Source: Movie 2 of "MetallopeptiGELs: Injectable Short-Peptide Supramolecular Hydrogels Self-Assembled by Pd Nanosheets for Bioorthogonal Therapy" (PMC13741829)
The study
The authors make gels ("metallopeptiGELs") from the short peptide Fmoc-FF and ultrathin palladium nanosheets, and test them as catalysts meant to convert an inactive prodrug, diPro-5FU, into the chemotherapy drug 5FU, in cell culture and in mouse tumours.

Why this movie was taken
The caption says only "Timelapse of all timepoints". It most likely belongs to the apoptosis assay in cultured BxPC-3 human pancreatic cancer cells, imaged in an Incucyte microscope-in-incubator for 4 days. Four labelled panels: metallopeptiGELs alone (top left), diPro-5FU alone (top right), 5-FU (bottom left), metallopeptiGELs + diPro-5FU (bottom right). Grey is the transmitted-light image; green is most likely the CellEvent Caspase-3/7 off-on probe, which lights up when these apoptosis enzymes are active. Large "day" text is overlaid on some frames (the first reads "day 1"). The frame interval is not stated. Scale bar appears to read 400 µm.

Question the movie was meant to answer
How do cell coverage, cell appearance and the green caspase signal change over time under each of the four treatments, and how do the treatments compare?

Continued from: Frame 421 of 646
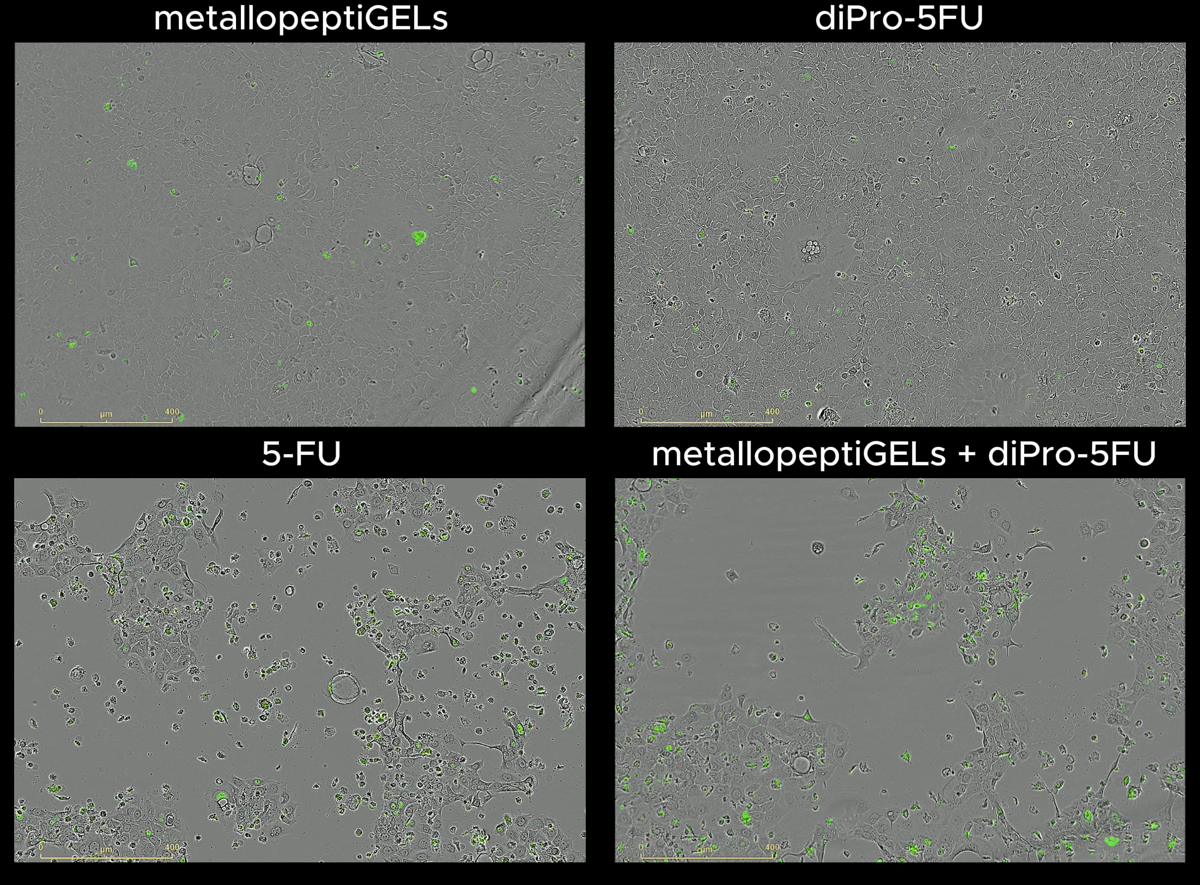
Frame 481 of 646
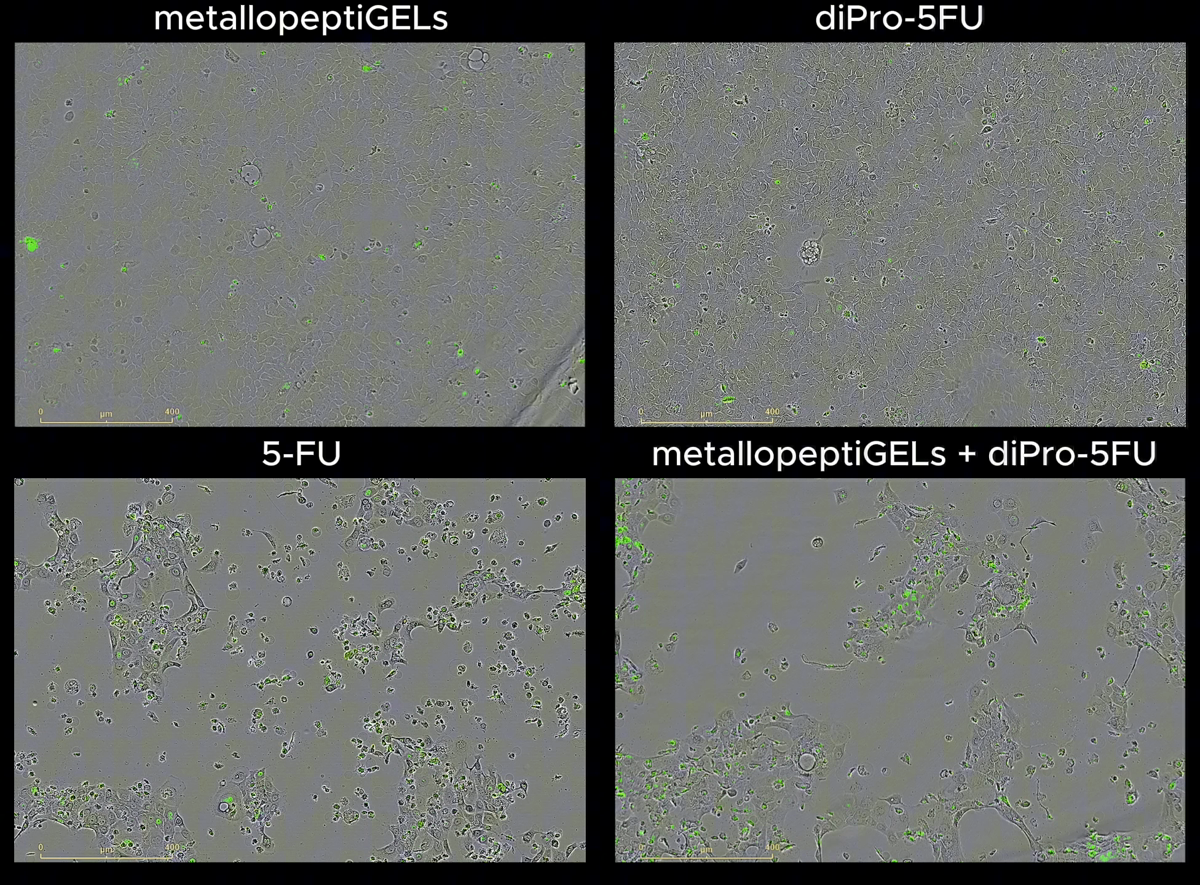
The 5FU-treated remnants are now tearing apart under their own tension. The cord linking the middle island to the lower colony snaps in the first of two recorded steps. Its upper part swings into an oblique strand that later shortens toward its island, while the lower stump joins the colony below. In the second step a hole opens inside the upper-left colony, the most intact tissue left in this well. Survivors can probably still contract, but too few remain to carry the load. The long-lived cavity structure also disappears, probably because its caspase-active rim cells failed and it burst or detached.

The combination tissue follows the same course. Its upper sheet thins into a slanted band, the lower-right strands gather into a tapering island held by thin cords, and the left margin breaks up. A caspase-active cluster brightens at that margin's upper end, so the earlier drop there was not recovery.

Both controls stay closed. In gel-only, a bright cluster occupies a different place at each time point, most simply explained by drifting corpses. The prodrug vesicles swell further. A returning tint makes weak signal hard to compare.

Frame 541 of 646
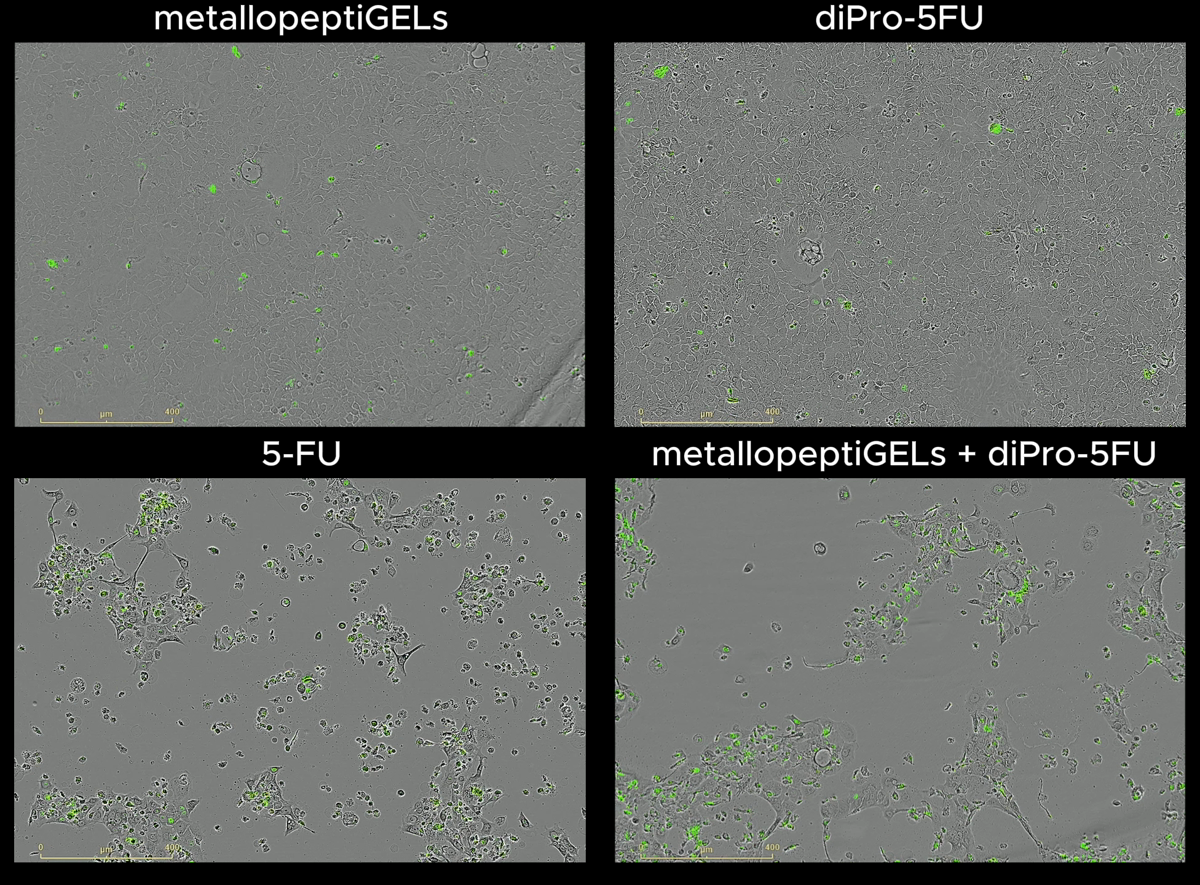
The 5FU survivors are now pulling into isolated knots, and some knots switch on executioner caspases together. Over two recorded steps, the hole in the upper-left colony widens and the tissue collects into three clumps joined by thin, stretched cells; its uppermost clump turns strongly caspase-positive in the first step. The oblique strand collapses, leaving compact clumps. Failing adhesion plus remaining contractility probably drives this.

In the combination well, caspase-positive signal increases by about a third through the lower-left sheet, which had been its most intact area. More of this tissue is still attached than under 5FU, fitting delayed or weaker exposure.

Two large, smooth discs stand out over the prodrug sheet at one time point and fade at the next. They are probably not raised epithelium: faint discs lay in the same two places from day 1, the lower one over bare substrate, and cell borders show through them. Bubbles, droplets or marks on the plate are likelier. A caspase-active cluster remains near the smaller disc's former edge. Both control sheets stay closed, while their bright clusters move or newly appear.

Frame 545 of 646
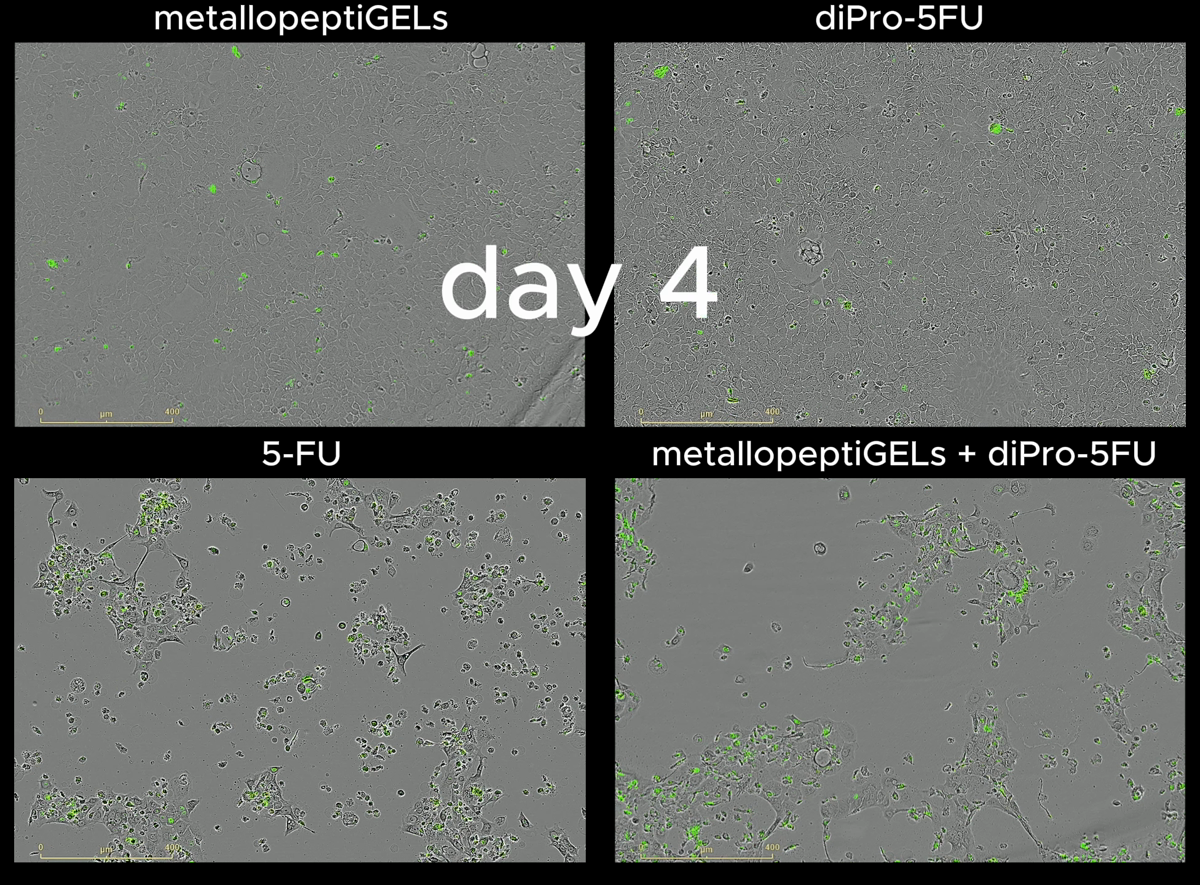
The cells have not visibly changed: sheets, clumps, strands and caspase-positive cells match in all four wells as a "day 4" label appears over another held time point. The label does date the later phase. Between the day 3 and day 4 labels, roughly one day, the 5FU tissue went from torn islands to isolated knots among loose bodies, and the combination well lost more of its cover.

BxPC-3 cells divide out of step, so this staggered loss fits a drug that probably kills each cell after it enters S phase. Slow cyclers may survive longest: a well-spread, caspase-negative cell still grips the substrate beside a dying 5FU clump.

Gel-only and prodrug sheets are closed three days after the first label, which strengthens the case that breakup needs both components. The controls are not entirely quiet: small caspase-positive spots in gel-only have roughly doubled since the day 3 label, to about 75, against about 235 in the combination well, and the prodrug sheet carries more small dark bodies. Crowding and shed corpses probably explain both, though mild toxicity of either component is possible.

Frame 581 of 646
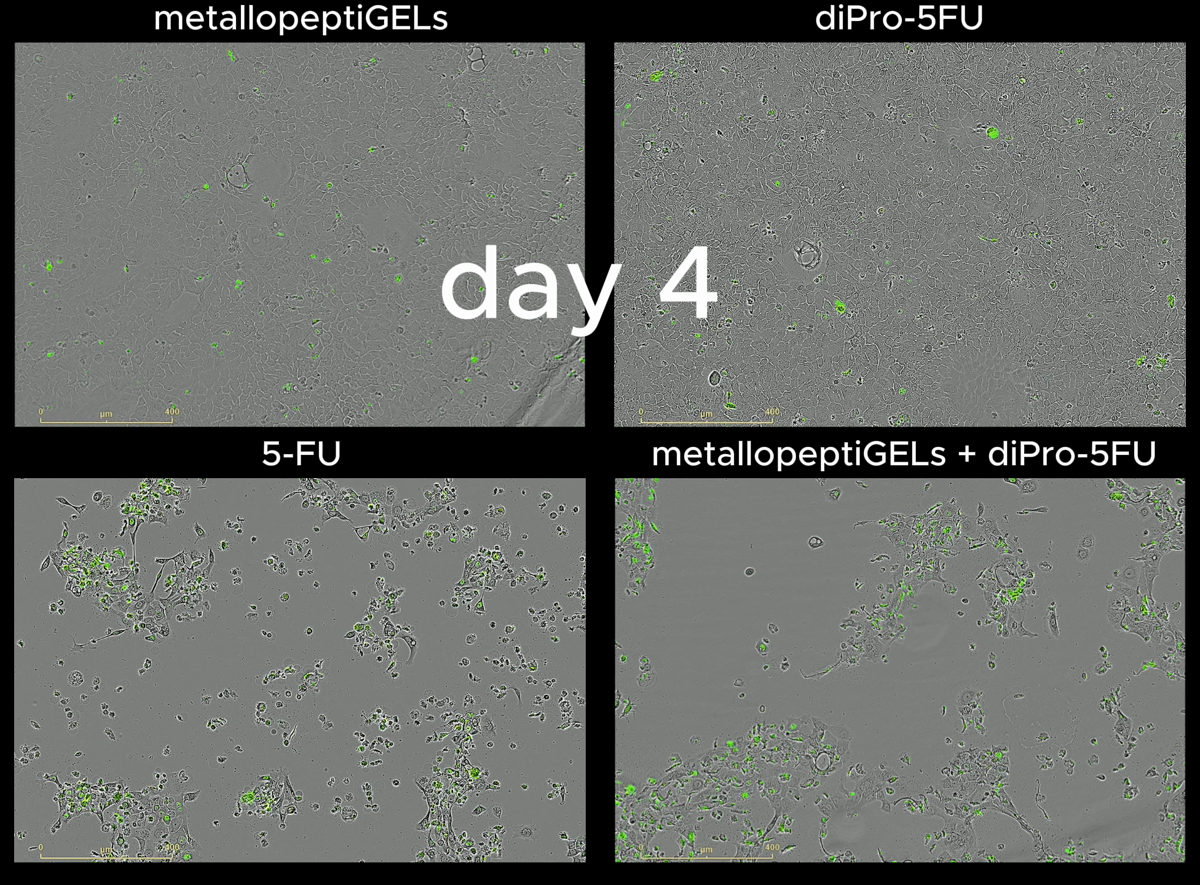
The 5FU survivors are losing their last bridges while more of their clumps turn caspase-positive. After a held image, one recorded step breaks the ring of stretched cells in the upper-left colony: the upper clump now hangs by a single thin strand, and the lower clump spreads cells up into the former hole. Caspase signal strengthens in the left clump and in clumps along the lower edge. The caspase-negative spread cell beside the middle clump bends but stays attached, so some cells can still move.

In the combination well, left-margin cells round into separate caspase-active bodies. The tapering lower-right island contracts downward, leaving its tip behind as a small separate group, and its cords shorten or break, again following 5FU. Caspase-positive spots no longer increase overall, so new deaths are probably balanced by corpses dimming or detaching.

Both control sheets stay closed. The prodrug vesicles probably merge into one larger cavity, while a gel-only cavity crumples. A smooth disc over bare substrate in the combination well, where no epithelium could seal a dome, has been there since day 1, which supports reading the large prodrug discs as bubbles, droplets or marks.

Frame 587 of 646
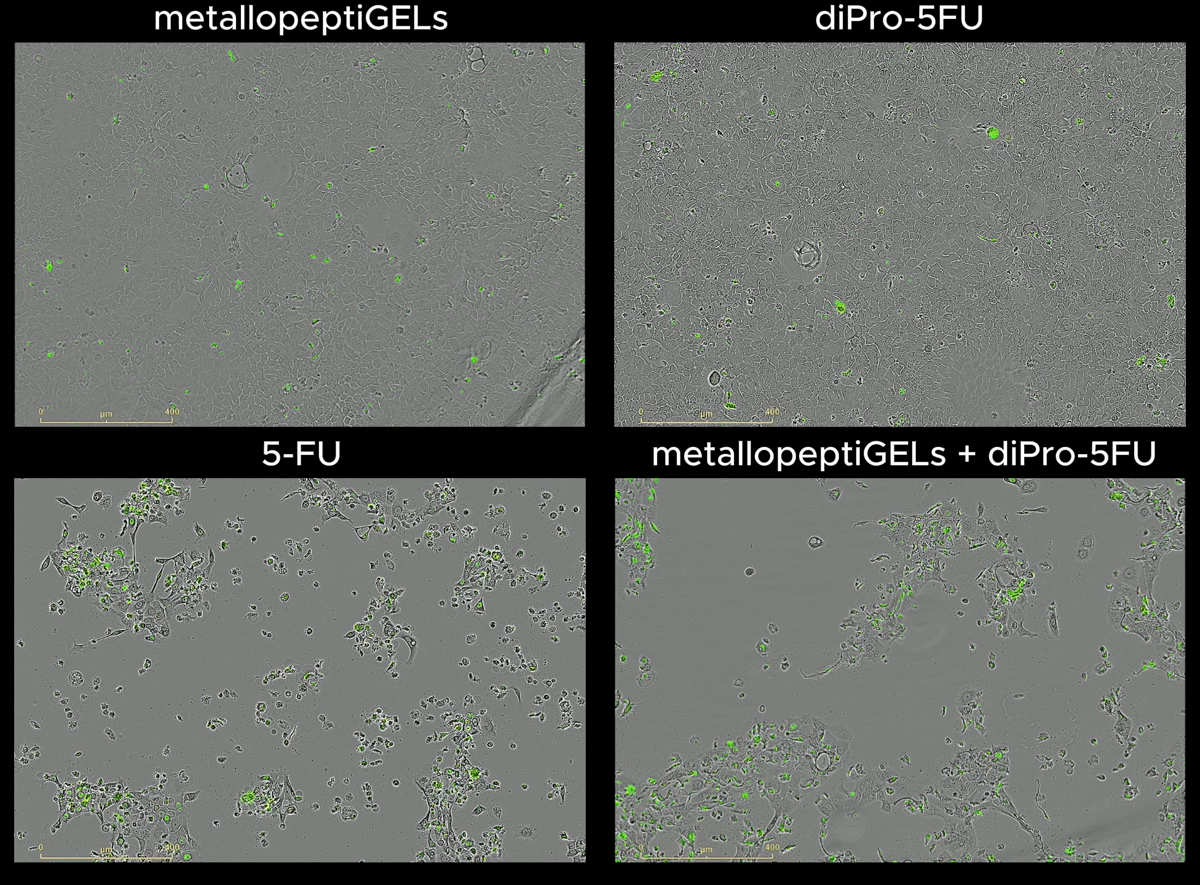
The cells have not visibly changed: clumps, strands, cavities and caspase-positive cells match in all four wells, so this is still the held day 4 time point and gives no information on the rate of death.

With the label gone, the control tissue beneath it proves intact. Gel-only cells form a continuous sheet of clearly bordered, polygonal cells right up to the presumed gel folds, with only scattered caspase-active cells. If those folds are gel, direct contact has opened no hole by day 4. The uncovered prodrug epithelium is also closed, with a few caspase-positive spots. It again carries more small dark bodies than gel-only, most without signal; these are probably crowded-out cells or old corpses, though mild prodrug toxicity remains possible. The contrast with the broken combination tissue therefore holds across the whole visible field.

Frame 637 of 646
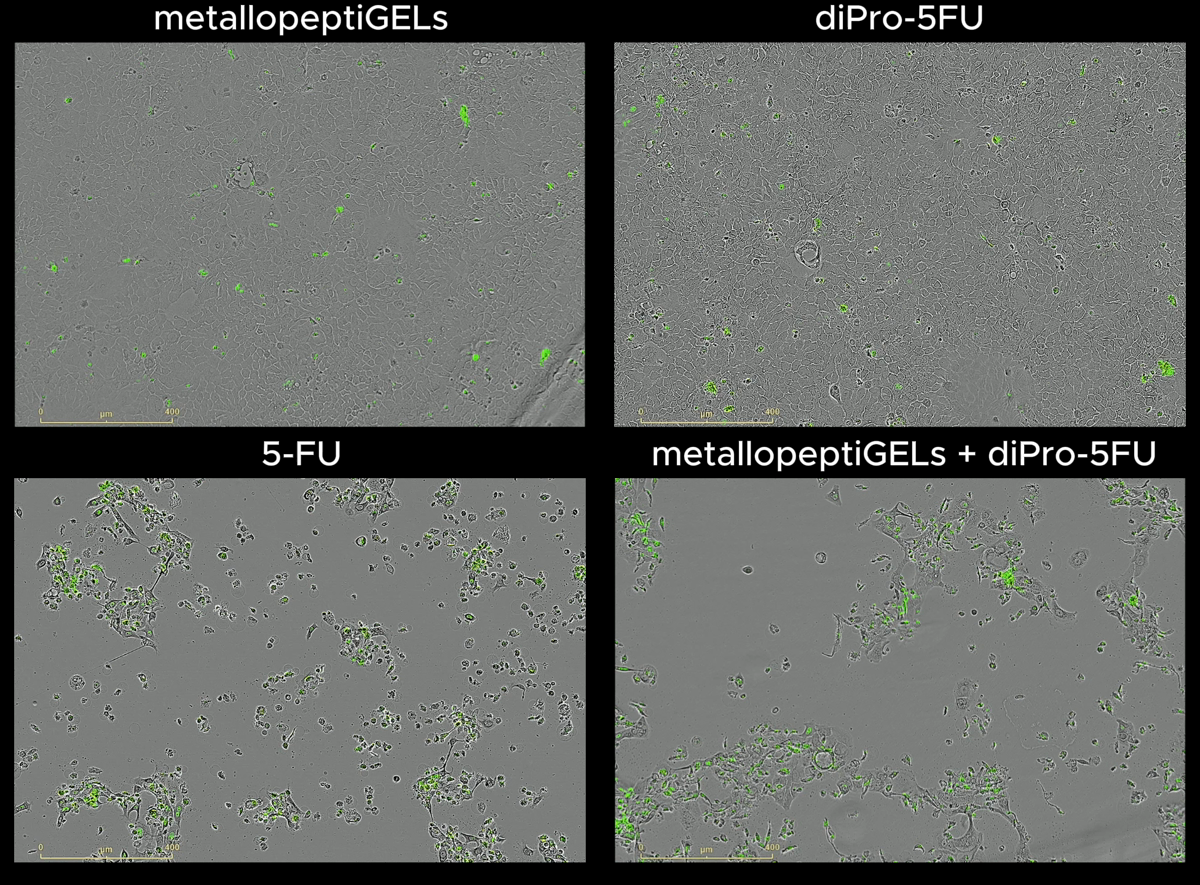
The 5FU survivors are still rearranging their attachments, so bridge loss was not the one-way process I implied. In the first of two recorded steps, stretched cells rejoin the hanging upper-left clump to its neighbours; in the second, this ring opens again, leaving the left clump apart and another link drawn into a thin strand. The middle island contracts, and its spread, caspase-negative neighbour is no longer distinguishable, probably pulled in or rounded. Adhesion and contractility evidently persist in some cells among many corpses.

In the combination well, the upper sheet's long trailing arm persists through the first step, then retracts, while caspase signal concentrates in a clump on its right and at the lower-left corner. Drug damage probably continues there, with more tissue still attached than under 5FU.

Both control sheets stay closed. In gel-only, a cluster brightens beside the folds, then another where dark bodies already lay, so local apoptosis is as plausible as drifting corpses. Prodrug clusters brighten and fade without opening holes.

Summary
BxPC-3 cells behave as an epithelium whose integrity depends on adhesion, junctional tension and replacement of dying neighbours. The movie holds 22 time points, about four hours apart if the labels mark whole days, so it spans roughly 3.5 days. At day 1 (frame 1) all wells held separate islands with sparse caspase-3/7 activity. By day 2 (frame 197) islands had spread and fused, probably more by flattening than division; the prodrug well was nearly confluent, while gel-only, 5FU and combination wells all still had wide gaps.

Between days 2 and 3 the wells diverged. Gel-only cells sealed their gap, 5FU sheets tore from internal holes into fragments (frames 241–367), and caspase-active cells multiplied in the combination well as its gaps widened (frames 271–367). This delay fits 5FU's known action: blocked thymidylate synthesis and RNA/DNA damage, killing cells as they try to cycle. After day 3, dead or dying 5FU cells littered the gaps and survivors contracted into cords and knots (frame 481). By the last time point (frame 637), 5FU tissue was scattered clumps and the combination well kept partial, caspase-rich sheets, while both controls were closed cobblestone.

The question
Partly answered. 5FU fragmented most, the combination followed with more tissue attached, and the two controls closed and stayed closed (compare frames 197, 367, 481 and 637). Counted the same way, caspase-positive spots in the combination well rose from about 40 at day 2 to 190 at day 3 and 235 at day 4; 5FU rose from about 40 to 70 and 110. Prodrug stayed near 20–40 through the day 4 label, and gel-only went from about 35 at days 2 and 3 to 75 at day 4, so gel alone is not silent. Loss of cover and caspase signal need not agree, because late corpses dim or detach. Gel-only and combination cells both faced open gaps at day 2, and only those without prodrug filled them. Breakup that needs both components supports palladium activating diPro-5FU, but the movie measures no drug, shows one field per well, and shows no untreated cells or prodrug with palladium-free gel.

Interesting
1. Loose dead cells flood the 5FU gaps in a single step (frame 421), whereas the central combination gap stays nearly clear and its loose bodies collect among the lower-right strands. The presumed gel shifts in that same step, so plate movement may have redistributed corpses. The gel might also trap them, or death might be earlier-stage or slower. The difference is clear; its cause is uncertain. Test 5FU plus gel, and count floating cells with a membrane-integrity dye.

2. Many combination cells are caspase-active while still attached and stretched (frames 367, 637). One turned positive at frame 241 and stayed spread for about 20 hours as its signal faded. Caspase activation may precede detachment by a long time at lower drug exposure, and some cells might survive it. I am confident of the attachment, unsure of the rest. Track single cells across a 5FU dose series with a nuclear marker, and measure released 5FU.

3. Some cavities swell and others collapse without opening control sheets, and one 5FU cavity grew for a day, then outlasted the tissue around it until its rim became caspase-active. They may be fluid-filled domes reporting pumping and junction health; moderately likely. The large smooth discs are different: they sit in fixed places, even over bare substrate, so bubbles or marks are likelier. Test with ouabain, a junction-tight tracer and confocal sections.

